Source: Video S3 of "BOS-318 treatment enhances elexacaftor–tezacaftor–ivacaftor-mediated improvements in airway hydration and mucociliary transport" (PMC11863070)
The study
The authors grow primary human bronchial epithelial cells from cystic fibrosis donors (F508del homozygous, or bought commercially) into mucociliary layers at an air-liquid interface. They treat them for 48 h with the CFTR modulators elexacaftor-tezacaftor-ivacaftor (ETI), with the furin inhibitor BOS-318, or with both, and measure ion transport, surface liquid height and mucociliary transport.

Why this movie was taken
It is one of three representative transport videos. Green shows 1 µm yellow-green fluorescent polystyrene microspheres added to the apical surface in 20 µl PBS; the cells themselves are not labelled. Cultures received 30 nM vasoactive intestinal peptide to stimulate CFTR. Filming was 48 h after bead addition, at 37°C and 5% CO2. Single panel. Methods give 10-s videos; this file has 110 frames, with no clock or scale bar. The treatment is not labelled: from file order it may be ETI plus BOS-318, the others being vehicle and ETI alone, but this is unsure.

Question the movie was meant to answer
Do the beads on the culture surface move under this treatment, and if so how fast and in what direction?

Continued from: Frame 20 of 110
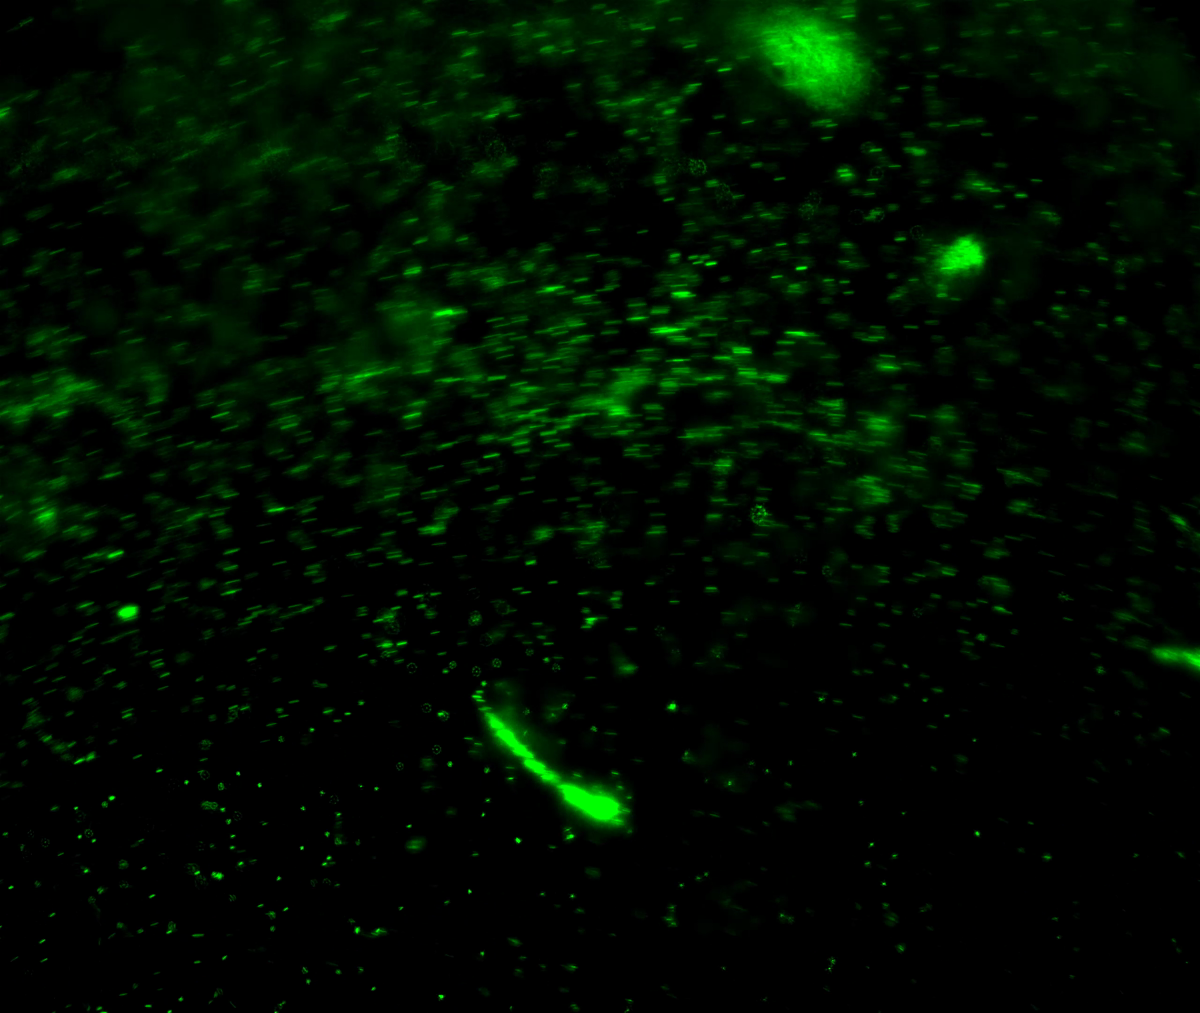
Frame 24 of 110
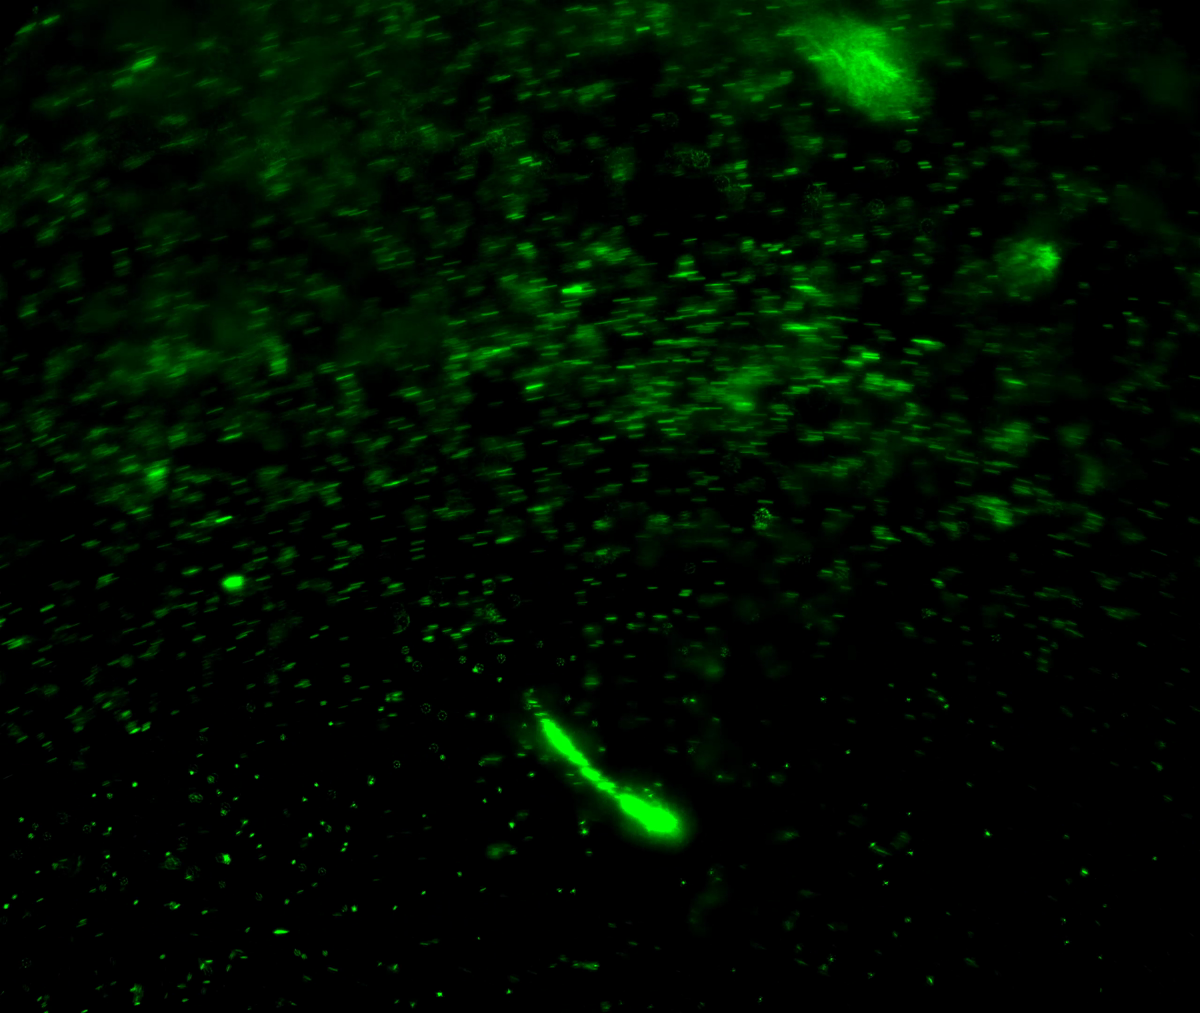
The cilia keep the surface liquid turning clockwise without pause, but the strand is now slowing. Its steps are about a tenth shorter than a few frames ago, while the compact clump climbs along the curve at an unchanged pace, nearly twice the strand's. The round clump keeps its own pace and so slightly outpaces the strand, and the outer diffuse clump now lags it only a little. The strand has been sinking inward, so it is probably entering slower liquid nearer the swirl's centre.

The round clump dims and looks more open while the outer clump shows sharper fibre-like texture. Aggregates changing height or tilt could cause both, though the round clump may also be loosening.

The strand's middle is now a narrow beaded neck between thicker ends. Its length barely changes in this interval, but it is nearly a third longer than at the start, so earlier stretching is possible; the gel remains joined. A ring-like bead ahead of it stays almost still while streaked beads pass, again supporting a slow population beneath or above mobile liquid.

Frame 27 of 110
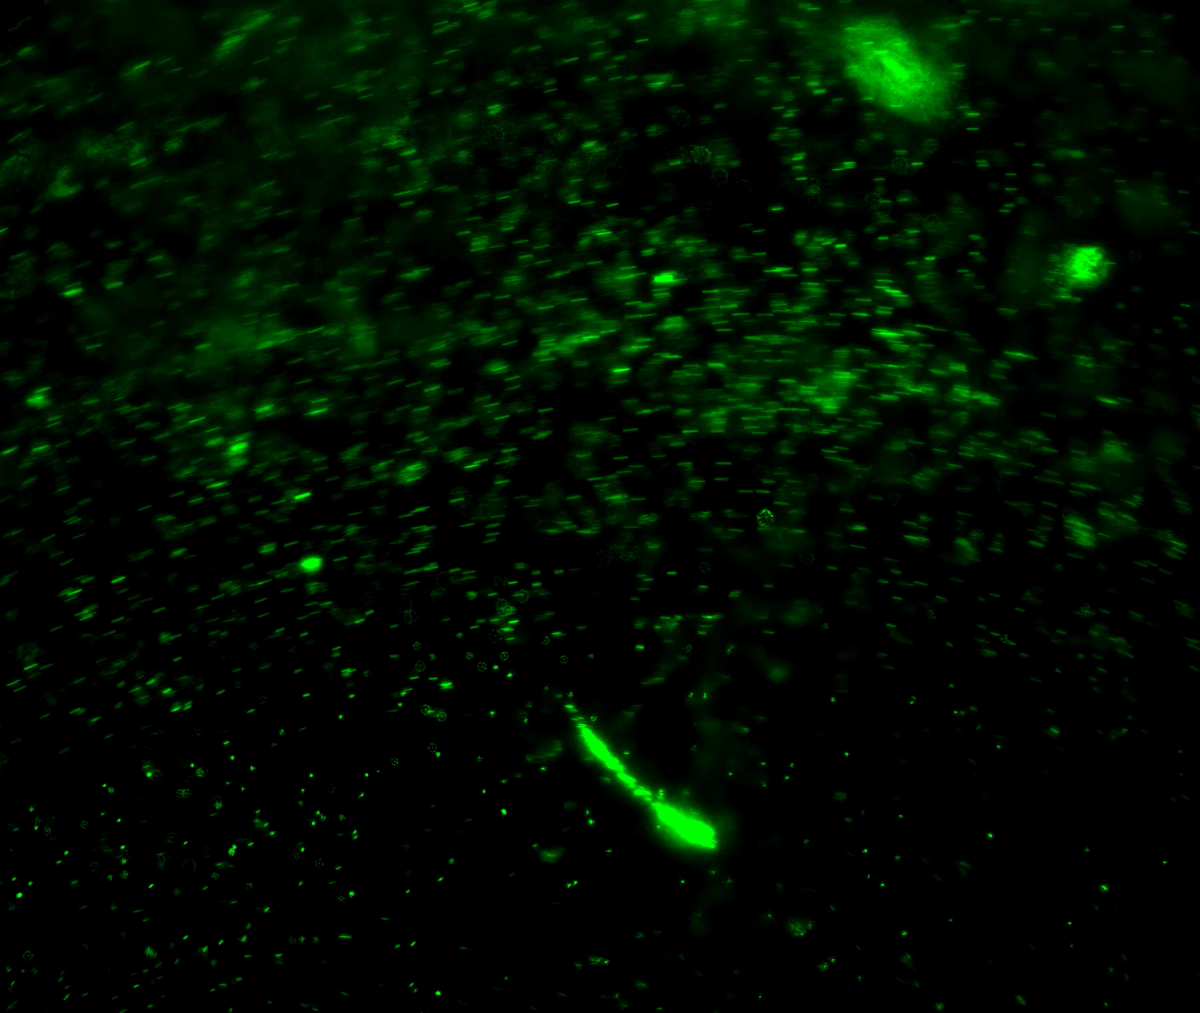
The cilia keep driving the surface liquid clockwise at the same even pace. A blurred aggregate just outward of the strand travels almost twice as far as it does, while a ring-like bead farther out scarcely shifts. Because this aggregate lies close to the strand but is out of focus, it probably rides at another height, so layered shear remains likely, although a steep speed gradient outward from the swirl's centre could contribute.

The strand's leading end drops farther than its tail, so the whole gel pivots slightly clockwise as it advances. The swirl would turn a cohesive piece this way. Its beaded neck holds and its length changes little.

The round clump brightens and becomes compact again while outpacing the strand by about a third. I should therefore withdraw the suggestion that it was loosening; turning or a change in height explains the reversal better. The outer diffuse clump now about matches the strand.

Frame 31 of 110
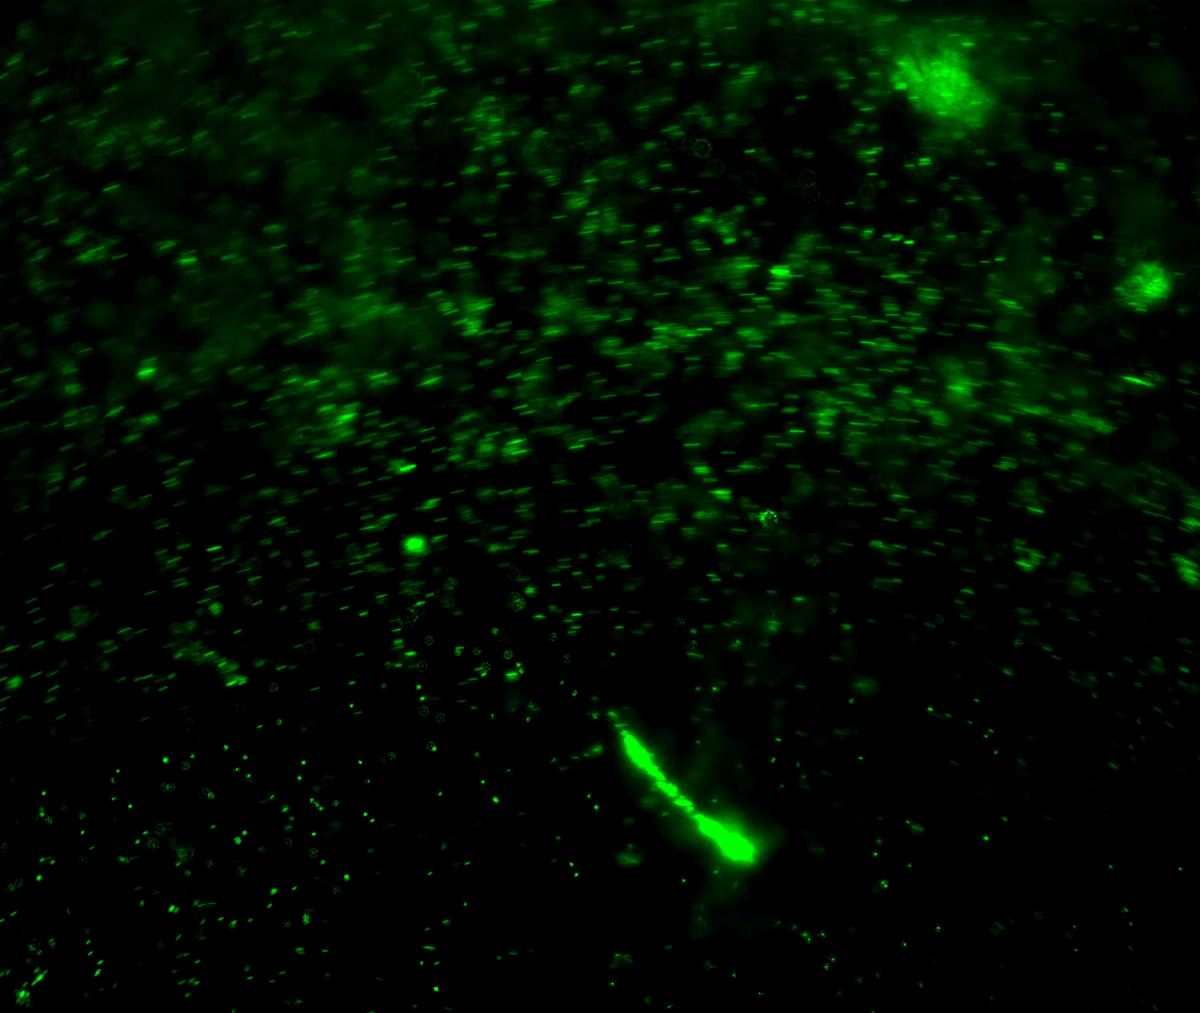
The cilia keep driving the mucus clockwise, but its speed does not simply rise with distance from the swirl's centre. A small mid-band clump and a blurred aggregate ahead of it each travel more than two and a half times as far as the strand. Loose beads farther out, around the round clump, move only about two-thirds as far as those in the middle band, and the round clump moves with them. A broad, slower patch of liquid or mucus therefore lies outside the fast band, where ciliary drive may be weaker or the layer thicker. The outer diffuse clump is slower still, at about 60% of the loose beads around it, so drag or another depth probably holds it back.

The strand's steps have shortened again, to little more than half their early length, and streaked beads near it have slowed with it. The compact clump, unchanged in pace, now covers about two and a half times the strand's distance, and the round clump over one and a half times. A ring-like bead between the strand and mid band hardly moves as streaks pass it.

The strand tilts a little more clockwise, keeping its beaded neck and length. The round clump dims and looks more open again; this repeated reversal favours turning or changing height over breakup.

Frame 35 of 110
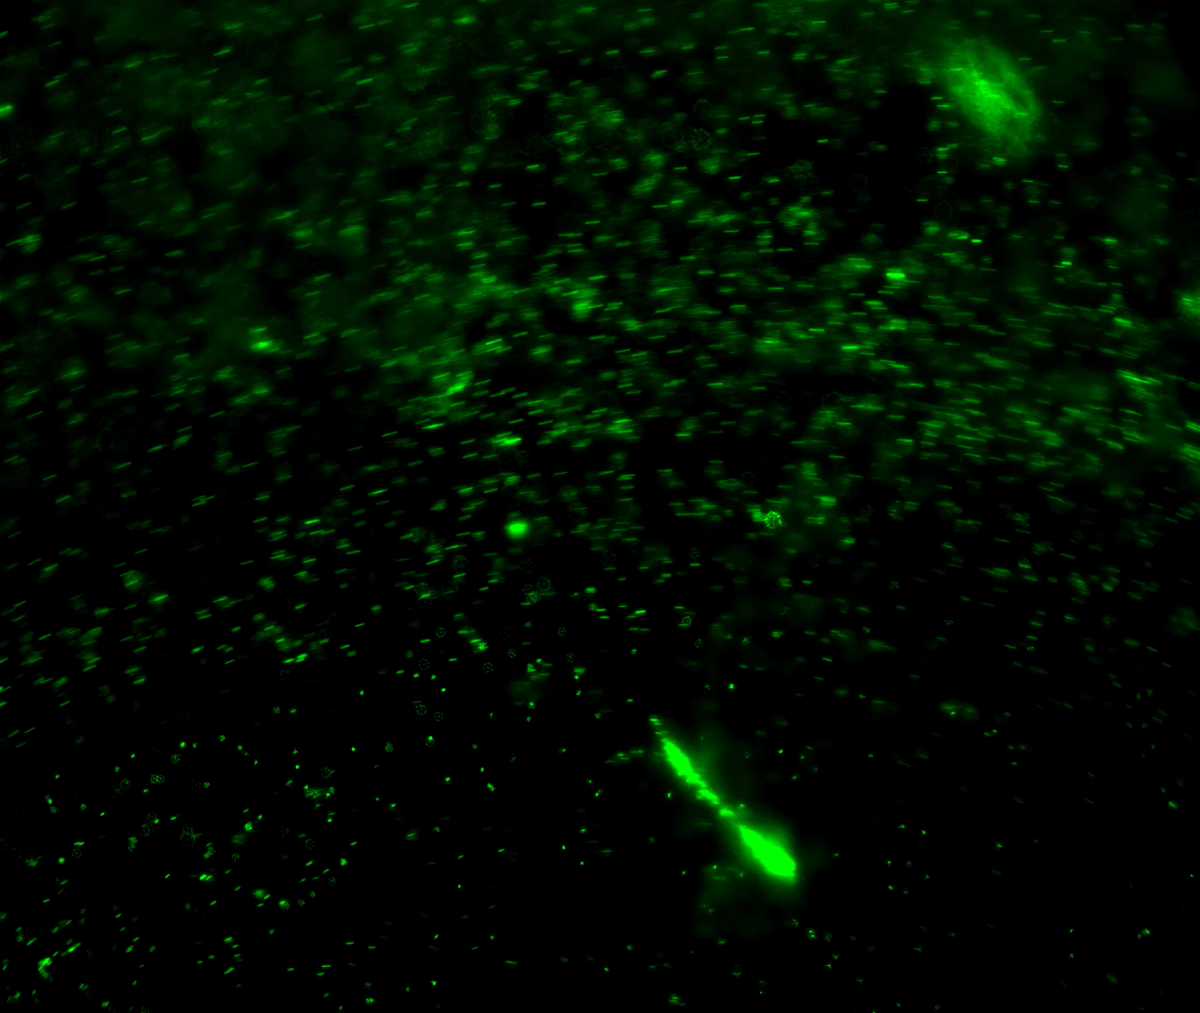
The cilia keep the liquid and mucus circulating clockwise. A small aggregate in the near corner behind the strand climbs steeply, while the strand heads forward and downward, at roughly similar speeds. Their crossing directions place the mobile layer's pivot roughly, and probably outside the field, beyond the strand.

A second movement is now clear beneath or above this stream. Sharp, slow beads on the strand's side, at about a third or less of the pace of streaks among them, mostly drift outward across the stream, toward the fast band, and the backward slipping seen earlier has almost stopped. Beads crossing the main flow on the same ground must lie in another layer with its own direction. Locally different ciliary beating could drive this, or a weak cross-circulation of the kind modelled for swirling mucus [PMC4975472]; the movie cannot decide.

The compact clump travels about two and a half times as far as the strand, and small mid-band clumps only a little farther. Ring-like beads still hardly move.

The strand swings a few more degrees clockwise, and its neck thins behind the leading end to a fine beaded thread. It is perhaps 5% longer than at the last look and over a third longer than at the start, so stretching of the gel is possible, though tilt could also lengthen it. The outer diffuse clump becomes longer and more fibrous, as mucus strands drawn out or turned by shear would. The round clump is leaving the field.

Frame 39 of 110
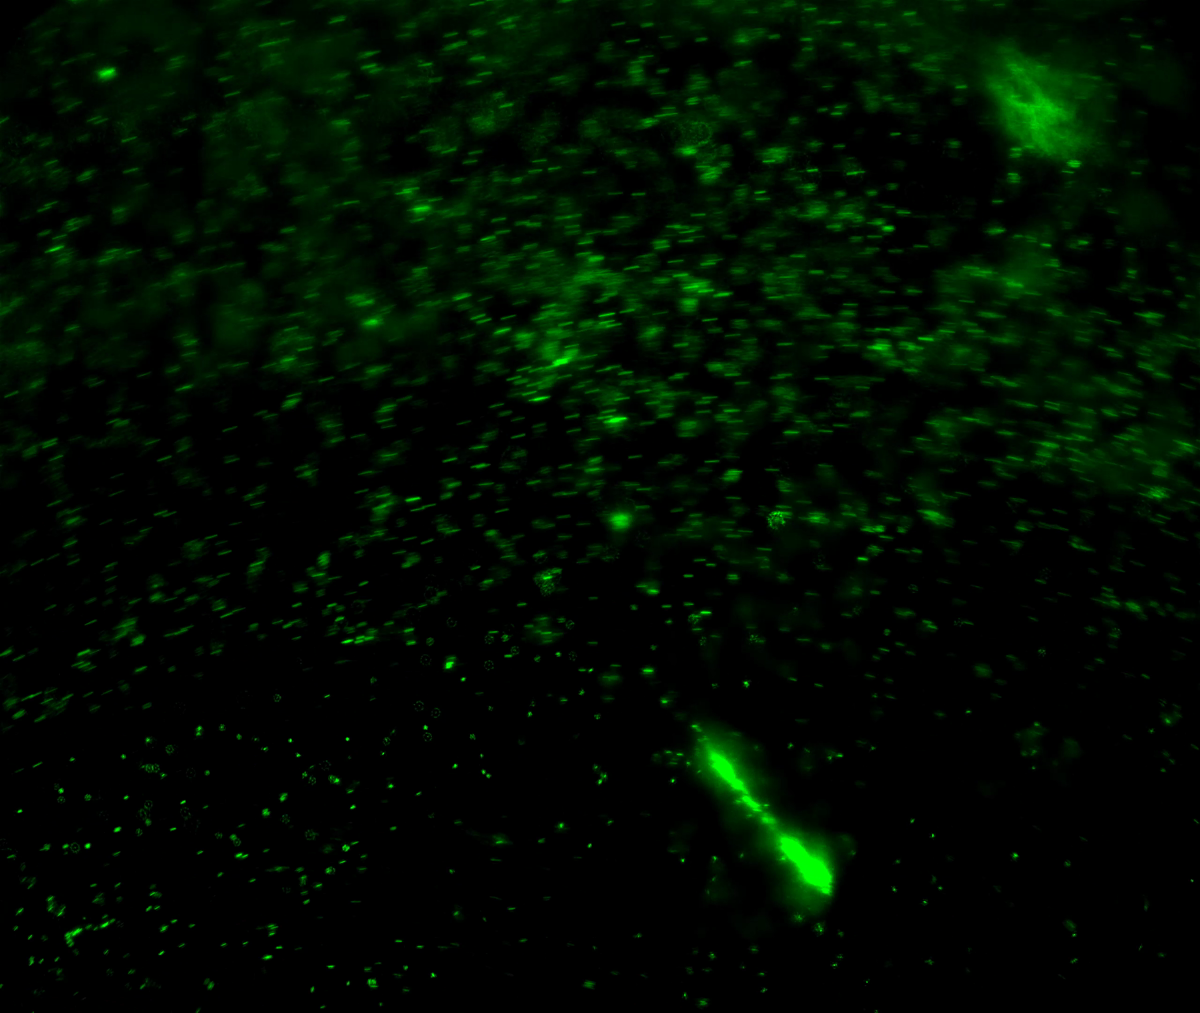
The cilia are now moving a wider stretch of liquid quickly. Loose beads outside the middle band, which recently ran at two-thirds of its pace, almost match it as the slower patch that carried the round clump passes out of the field. This looks like slower mucus being carried away rather than cilia there speeding up, though either is possible.

The compact clump now travels about two and a half times as far as the strand, up from 1.7 times at frame 20. Its own steps are unchanged; the strand is what has slowed, and the streaked beads near the strand have slowed with it, as expected where it sinks toward the swirl's centre. Many loose beads beside the compact clump now fall behind it.

The outer diffuse clump runs about a quarter faster than the strand but still well behind the beads around it, and a small clump passing just inward of it moves more than twice as fast as the strand. The diffuse clump probably rides at a slower depth or meets more drag.

The strand turns a little more clockwise and is now nearly straight, at unchanged length. A few beads beside its tail keep pace with it, perhaps held in the same gel.

"Held" was too strong for many ring-like beads: several inside the mid band creep forward at about a third of the strand's pace, fitting a slow layer better than firm adhesion.

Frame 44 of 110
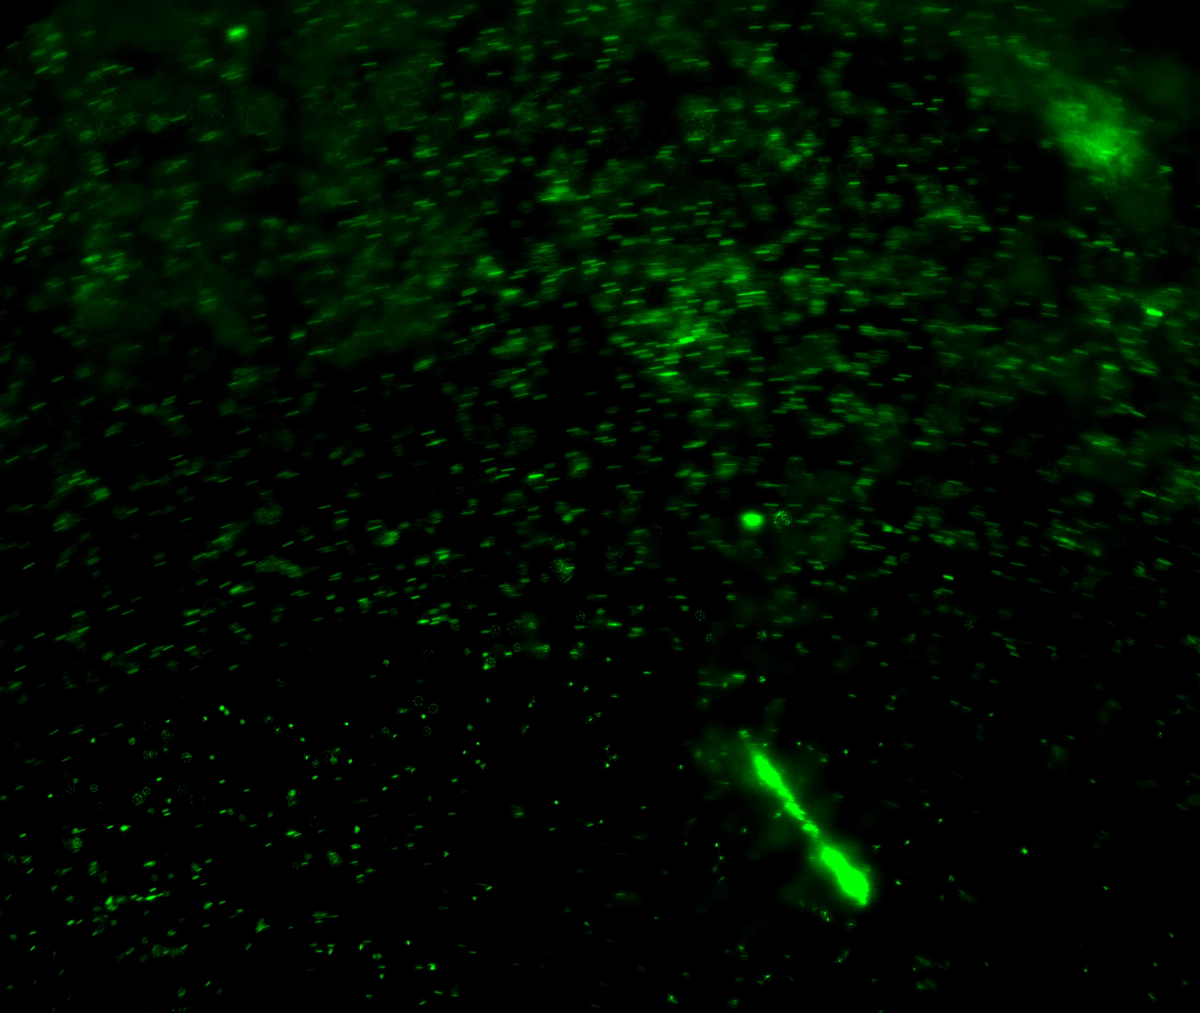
The cilia are moving several clumps at almost the same speed over a wide stretch of epithelium. A small clump rising upstream, the compact clump now travelling level, and another descending near the far side all advance by nearly equal, steady steps. A rigidly rotating layer would carry the outer clumps faster, so speed here is probably set mainly by local drive, while coordinated beat direction curves the path.

Loose beads close beside the compact clump, however, now move only about two-thirds as far as it does, although they kept pace with it when it entered. The clump's speed has not changed, so it probably rides at a faster height than those beads.

The compact clump covers about three times the strand's distance. It closes almost all the space to a ring-like bead in its path that barely shifts. Whether it passes over should test whether they lie at different heights. On the strand's side, nearly all the sharp slow beads drift outward across the stream, so that second layer still has its own direction.

The strand turns about three degrees clockwise at unchanged length, so its gel still holds. The outer diffuse clump now outpaces it by roughly 60%, while dimming and trailing a faint veil. That could be loose mucus drawn out by shear, or a change in height.

